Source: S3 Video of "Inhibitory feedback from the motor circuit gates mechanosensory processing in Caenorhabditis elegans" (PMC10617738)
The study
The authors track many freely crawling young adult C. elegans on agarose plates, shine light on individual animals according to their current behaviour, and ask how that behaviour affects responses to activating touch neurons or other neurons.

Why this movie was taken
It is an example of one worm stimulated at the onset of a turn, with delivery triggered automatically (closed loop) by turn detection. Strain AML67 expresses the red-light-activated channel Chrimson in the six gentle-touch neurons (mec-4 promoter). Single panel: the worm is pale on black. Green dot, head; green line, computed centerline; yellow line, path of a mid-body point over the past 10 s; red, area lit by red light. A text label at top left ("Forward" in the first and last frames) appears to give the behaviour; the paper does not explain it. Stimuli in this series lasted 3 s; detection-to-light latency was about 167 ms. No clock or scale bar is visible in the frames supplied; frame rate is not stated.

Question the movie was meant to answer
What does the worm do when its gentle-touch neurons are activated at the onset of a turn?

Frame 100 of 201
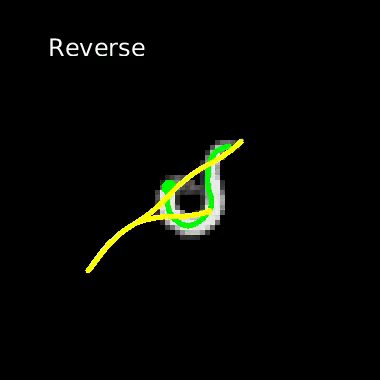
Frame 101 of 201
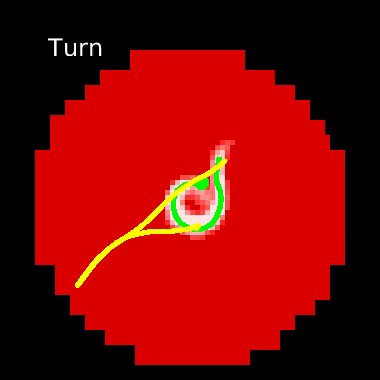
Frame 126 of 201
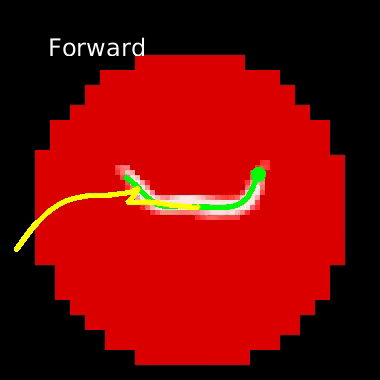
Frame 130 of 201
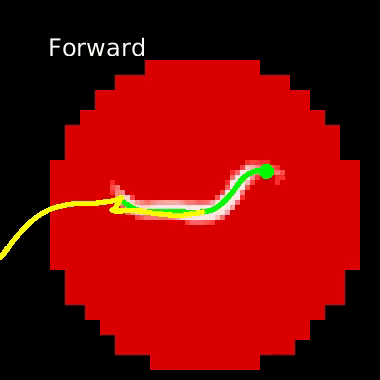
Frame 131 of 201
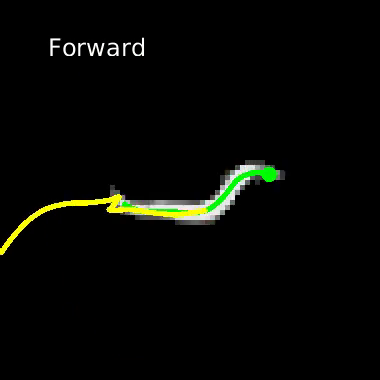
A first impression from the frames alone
A large part of the stimulus falls on a forward-crawling worm, which still does not reverse. Frames: the loop is open by 115, the label reads Forward by 121, and light persists to at least 130 of its roughly 30 frames. About a third to a half of the exposure therefore falls on an uncurled worm, yet no tail-led wave appears then or by 201. Established: in this strain, light starting during forward crawling often evokes reversal. Inference: either turn-linked inhibition of the reversal pathway outlasts the turn posture, or only stimulus onset is effective, so an onset missed during the turn is lost even though light continues. These are different mechanisms: a lingering gate, or an adapting (derivative-like) touch readout. Weak light or chance also remain possible.

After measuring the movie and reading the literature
Worm stays forward while lit after turning
One worm lit at the start of a turn finishes the turn and crawls forward through the last 1 to 1.6 seconds of light without backing up, which is what most single trials would show whether or not any inhibition outlasts the turn.

The deciding tests could not be run: no movie or figure opened aligns trials to turn exit, gives a second pulse after exit, or images neurons. What follows is one worm, plus one partner in S1.

The worm reverses spontaneously, coils, and is lit for 30 frames, 101-130, about 3 s. It is open by 115 and labelled Forward from 121, so a third to a half of the exposure falls on an uncurled worm. After registering the trail, headward velocity is positive in every frame from 114 to 201 (minimum +1.8 px/frame); the same measure finds this worm's earlier reversal and those in S2, S4 and S6. The observation is confirmed. In S1, a second turn-triggered worm moves headward in 5 of 5 lit windows after uncurling. Two of two is the count.

What causes it is untested. Even forward-crawling worms reverse in only about 16% of 3 s stimuli, against 4% with control light (Fig 1C). If sensitivity returned the moment the worm straightened, about one trial in fifteen would reverse in the light that remains (inference, constant hazard). No reversal is the default outcome. In S2, the paper's positive example, reversal starts about 2.2 s after light onset, longer than this lit stretch, though that is one worm.

The two proposed mechanisms fare no better. An onset-only readout is weakened by that late reversal in steady light and by the 2018 report that the Fast Reverse kernel is symmetric and not derivative-tuned; yet the S2 worm also slows at once at onset, so onset matters somewhat. For lingering inhibition the pooled data disagree. Fig 1C shows a turn excess of about 0.025, under the 0.04-0.06 I would expect from prompt release. But the repeat in the same strain, S7B Fig, shows an excess of about 0.09, roughly half the forward response, as prompt release would predict. I had leaned on the first; the second removes that lean.

The source paper presents this movie as its example of non-reversal, states that turns last under 2 s, and scores reversal anywhere in the 3 s window. Lit post-turn time is therefore already inside its turn bars, unseparated in Figs 1 and 4 and S1 and S7 Figs. Figs 2 and 3, S4-S6 and S8 were not opened, and the reviewer response was unreadable.

Verdict: a real and expected event, part of the source paper's result. What remains is a question, not a finding: does the gate outlast the turn? Realigning existing 3 s and 5 s trials to turn exit would answer it.

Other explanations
(1) Inhibition outlasting turn posture, about 17%. For: in Fig 1C turn excess over control, about 0.025, is below the 0.04-0.06 expected from a fully responsive third to half of the window (my inference). Against, found on recheck: the repeat of the same experiment in S7B Fig (AML67, 60 uW/mm2, N = 3,722 forward, 903 turn) gives about 0.21 forward, 0.12 turn and 0.026 control, a turn excess of about 0.09, roughly half the forward value and as large as prompt release would predict; no forward dim-light bar is shown there, so the ratio is approximate. The pooled data therefore do not agree, and do not support this rival. S6 and Fig 4 show that the gate exists, not how long it lasts. (2) Only onset is effective, about 10%. For: some touch responses are derivative-like (PMC6054533), and the S2 worm slows at once at light onset (4.2 to 0.8 px/frame, frames 100-105). Against: its reversal starts 2.2 s into steady light; the Fast Reverse kernel is described as symmetric and not derivative-tuned. (3) Dim 0.5 uW/mm2 trial: not excluded from the overlay, about 5%. (4) Tracking or label artefact: under 3%. (5) Co-activated posterior touch neurons favouring forward movement: untested, about 10%. The rivals overlap.

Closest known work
Nearest: PMC10617738 (opened), same trial, same non-reversal, same gating. PMC8827482 (opened, keyword passages): original recordings, 30 frames/s, stimuli of 1, 3 and 5 s; reversal scored anywhere in 3 s; S1's 147 lit frames fit a 5 s stimulus (inference). PMC6054533 (opened, keyword passages): worms ignore tap and light during Turn; derivative-like tuning for some transitions but a symmetric Fast Reverse kernel. PMC11460506 (opened, keyword passages): inhibitory acetylcholine receptor for the gate, same 3 s window. Left as new: only the question whether gating outlasts the turn under continuing light; I found no analysis of it in the parts read, and this movie does not answer it.

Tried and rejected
Against my readings: (a) S7B Fig contradicts the shortfall I had drawn from Fig 1C, so the lean toward lingering inhibition is withdrawn. (b) S2's immediate slowing at light onset shows that onset does have an effect, so the onset-only idea is weakened, not refuted. (c) The S2 latency is one worm, not a distribution. (d) S1 has a longer lit forward stretch without reversal than a short-exposure account needs. Also rejected: a hidden brief reversal at 111-113 (coil centreline jump; none in 114-201); slowing as a partial response (overlaps unlit post-turn speeds). The label reader by text width cannot separate Forward from Reverse, so those were read by eye. S1 plate-frame displacement is only 2 px per window, though consistent over 5 of 5 windows.

